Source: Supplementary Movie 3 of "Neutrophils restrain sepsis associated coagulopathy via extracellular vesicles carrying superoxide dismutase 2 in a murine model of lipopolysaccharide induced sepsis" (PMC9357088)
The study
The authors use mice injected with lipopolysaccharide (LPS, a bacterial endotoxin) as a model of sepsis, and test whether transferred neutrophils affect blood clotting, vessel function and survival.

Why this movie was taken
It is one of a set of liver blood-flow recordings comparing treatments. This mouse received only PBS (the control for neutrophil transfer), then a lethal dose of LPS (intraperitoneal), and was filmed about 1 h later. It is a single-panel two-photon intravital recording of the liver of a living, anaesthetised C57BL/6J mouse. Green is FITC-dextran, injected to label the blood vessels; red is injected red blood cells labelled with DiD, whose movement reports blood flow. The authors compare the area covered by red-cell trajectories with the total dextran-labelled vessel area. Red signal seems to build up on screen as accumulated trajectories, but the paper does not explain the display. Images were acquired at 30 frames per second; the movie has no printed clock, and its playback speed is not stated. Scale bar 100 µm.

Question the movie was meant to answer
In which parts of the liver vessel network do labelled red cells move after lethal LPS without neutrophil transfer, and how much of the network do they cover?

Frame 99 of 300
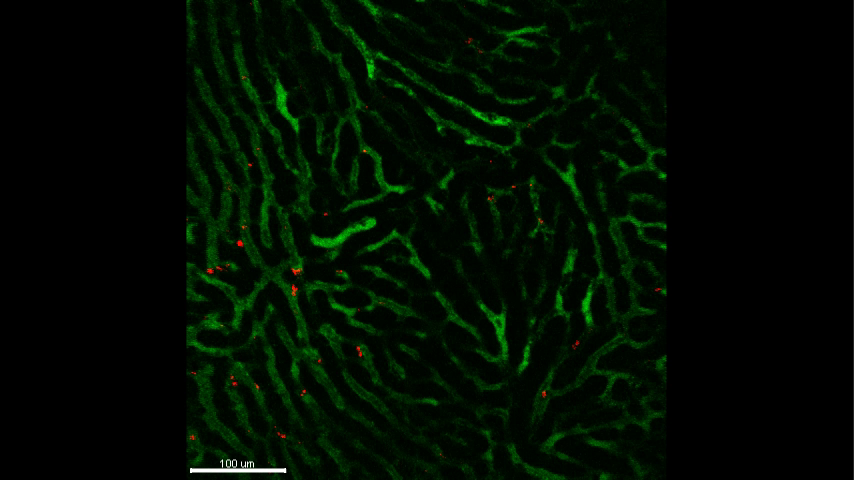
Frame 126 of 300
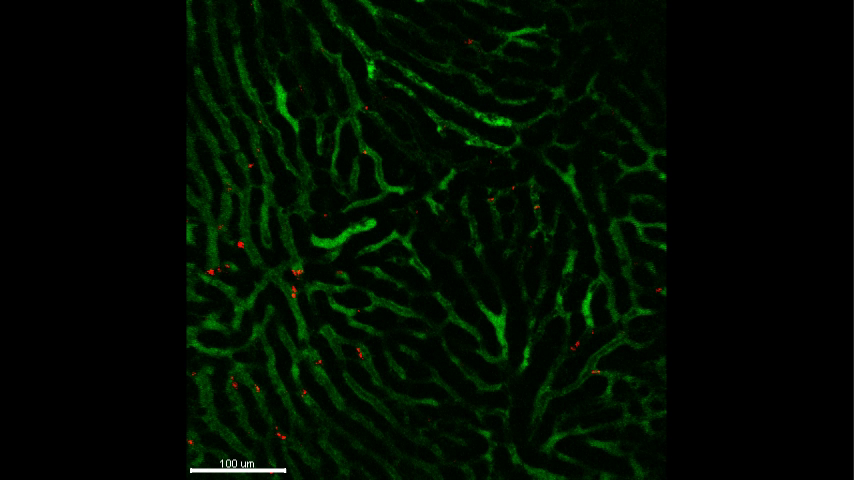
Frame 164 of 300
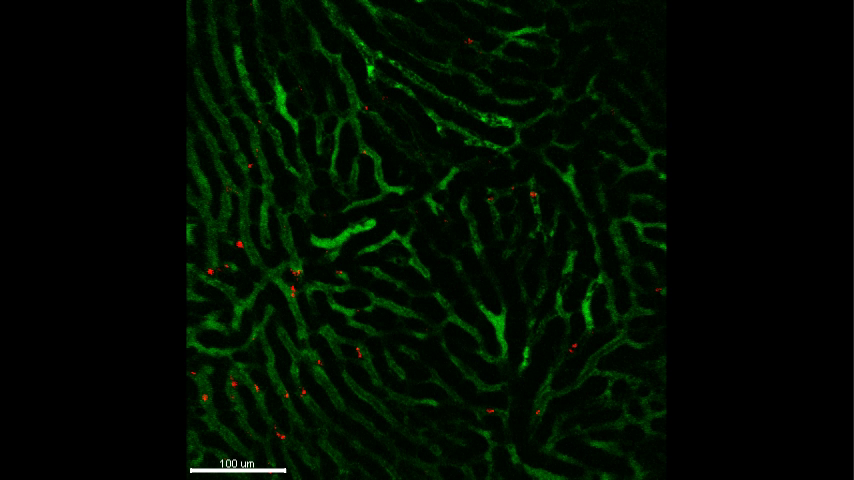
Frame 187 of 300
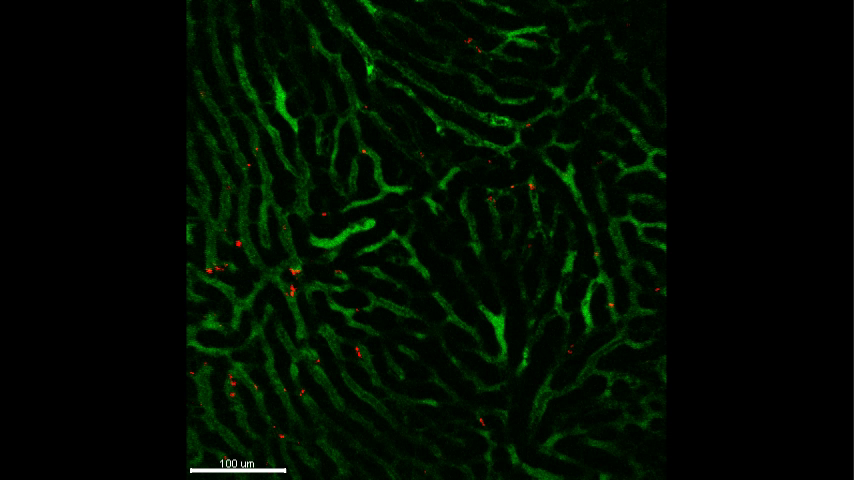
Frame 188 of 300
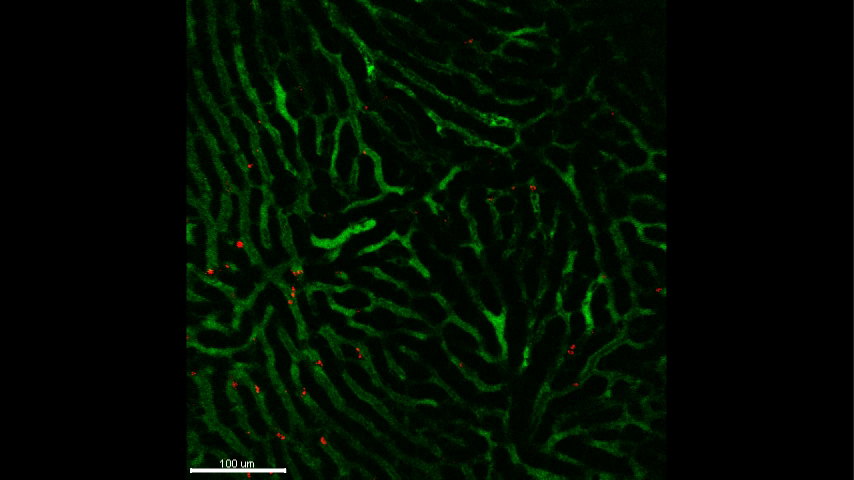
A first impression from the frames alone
Flow in the upper sinusoids collapses during the recording, starting near the time the right-hand route falters. Seen: the dextran column in the long upper sinusoids is fairly smooth early, becomes beaded by about frames 86–103 and stays so; the gaps then slow from about 7 to about 1.4 µm per frame (notes, frames 126–187). More than one neighbouring upper sinusoid becomes beaded. The right-hand labelled cell nearly stops around frames 77–80. Inference: unlabelled blood cells became slow enough to resolve, so a transition from fast to near-stagnant flow may have been caught live. The right-hand route later recovers (about 34 µm in one frame after frame 188) while the upper sinusoids keep slowing. This suggests a shared disturbance followed by local failure to recover, but the link is only a rough coincidence in time.

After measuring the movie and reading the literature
One liver channel slows almost to a stop
In this endotoxin-treated mouse, blood in one long liver capillary slows smoothly to almost a stop during the recording, but two other measured channels change at different times and single channels also stall and restart in the untreated control, so it looks like ordinary patchy stop-and-go flow rather than a shared collapse.

The case is one sinusoid. The tests that would be needed for a shared cause (pressure, breathing, raw timed data, several fields per mouse) cannot be run here.

Unlabelled cells are dark gaps in the green dextran. Kymographs along the long upper sinusoid U1 show these gaps bending from steep to nearly flat. The middle part falls from about 24 px/frame at frame 43, where tracking is weak, to 7 at frame 127 and 1 at frame 175, at 1.05 µm per pixel; both ends fall in parallel. A synthetic decay is recovered, and an independent automatic trace finds the same fall in two U1 segments. Drift of 1.35 px and steady sharpness do not explain it.

The first reader's timing is wrong. Slowing is under way by about frames 30-45, without a break at 69-103; the beads only then become slow enough to see. It is not shown to be a group event. The two neighbours measured, U0 and U2, have no resolvable motion at any time and stay unlabelled by red, so they could be stagnant, plasma-filled or too fast. U2 does gain static spots, during the drift. Among 70 traced segments the median texture change is 1.04-fold.

The proposed link with the right-hand route also fails in detail. That route slows over frames 29-96 and is released at about 97, not after 188. A left sinusoid is near-stopped at the start, released at about 56, slow again near 161, then recovers. Against this reading, U1 and the right route do slow together over frames 30-96, and moving red area falls over the first 72 frames before returning.

Stalling or restarting of single sinusoids appears in 3 of 3 other liver movies, including the PBS control. A U1-like smooth decay is not clearly repeated. Falling and rising segments number 2 and 2 here, 1 and 2 in the control, 3 and 2 with neutrophils and 1 and 0 with argatroban. The main movie has more resolved slow segments, 11 against 1-4, but one field per condition cannot test an LPS effect.

The best reading is ordinary intermittent sinusoidal flow. Its cause is untested: dark voids multiply at U1's inlet, but no plug is identified. Transient clogging by red cells is already discussed, and septic perfusion loss is known from hourly measurements. The paper shows perfused area only. What remains is one deceleration curve, and a reminder that a cumulative map marks a route as used even when it later slows.

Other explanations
1. Shared disturbance with local failure to recover (first reader), about 8%. For: U1 and R1 decline together over 30-96; L1 also declines after 56; moving red area falls from 162 to 67 px/frame over the first 72 frames, and in the right region from 52 to 3 by bin 97-120. Against: L1 is released at 56 and R1 at 97 with no break in U1; total moving red area returns to 137. Needed and unavailable: pressure, breathing, raw data.
2. Progressive LPS thrombosis caught live, about 8%. For: treatment; the paper's 4 h fibrin data. Against: stop-and-go in the PBS control and with argatroban. The recording lasts only about 6.4 s if each frame is 1/30 s, which is unconfirmed.
3. Drift or focus, about 3% for U1. Drift to 1.35 px, sharpness 0.124 to 0.132; it cannot create moving streaks with falling slope, but may explain U2's static spots.
4. Aliasing of regular beads, about 1% for frames 127-175, where correlations are 0.7-0.8; a real uncertainty for the early speeds.

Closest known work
Nearest: PMC7351228 (opened), mouse sinusoidal-network model; it discusses transient clogging of sinusoids by red cells, citing earlier work. Same: transient blocking of single sinusoids. Differs: a model, no LPS, no recording. PMC1550823 (opened), rat caecal ligation: platelet adherence at 1 h, sinusoidal microperfusion down at 3 h; time points hours apart, no within-recording dynamics. PMC5958313 (opened): absent or intermittent flow around Listeria foci in mouse liver; infection foci. PMC2410252 (opened): counts sinusoids containing flow after acetaminophen. What is left as new: only one measured deceleration curve in one sinusoid after LPS. From memory, a lead and not a test: 1990s in vivo microscopy of intermittent sinusoidal flow, not found in the open library.

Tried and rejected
Duplicated or spliced frames: none detected in 1-192. Focus or drift: rejected for U1, not for U2. Shuffled control: 0.07-0.18, which some early U1 values do not clear. Synthetic decay: recovered. Frame-to-frame profile correlation for change points: uninformative. Automatic survey at 0.28 missed U1's middle and finds it at 0.2, so its counts of slow flow are underestimates; 11 resolved slow segments in the main movie against 2, 4 and 1 elsewhere is an untested difference. Falling versus rising segments: no consistent excess. Speeds in U0, U2 and R2: not resolvable.

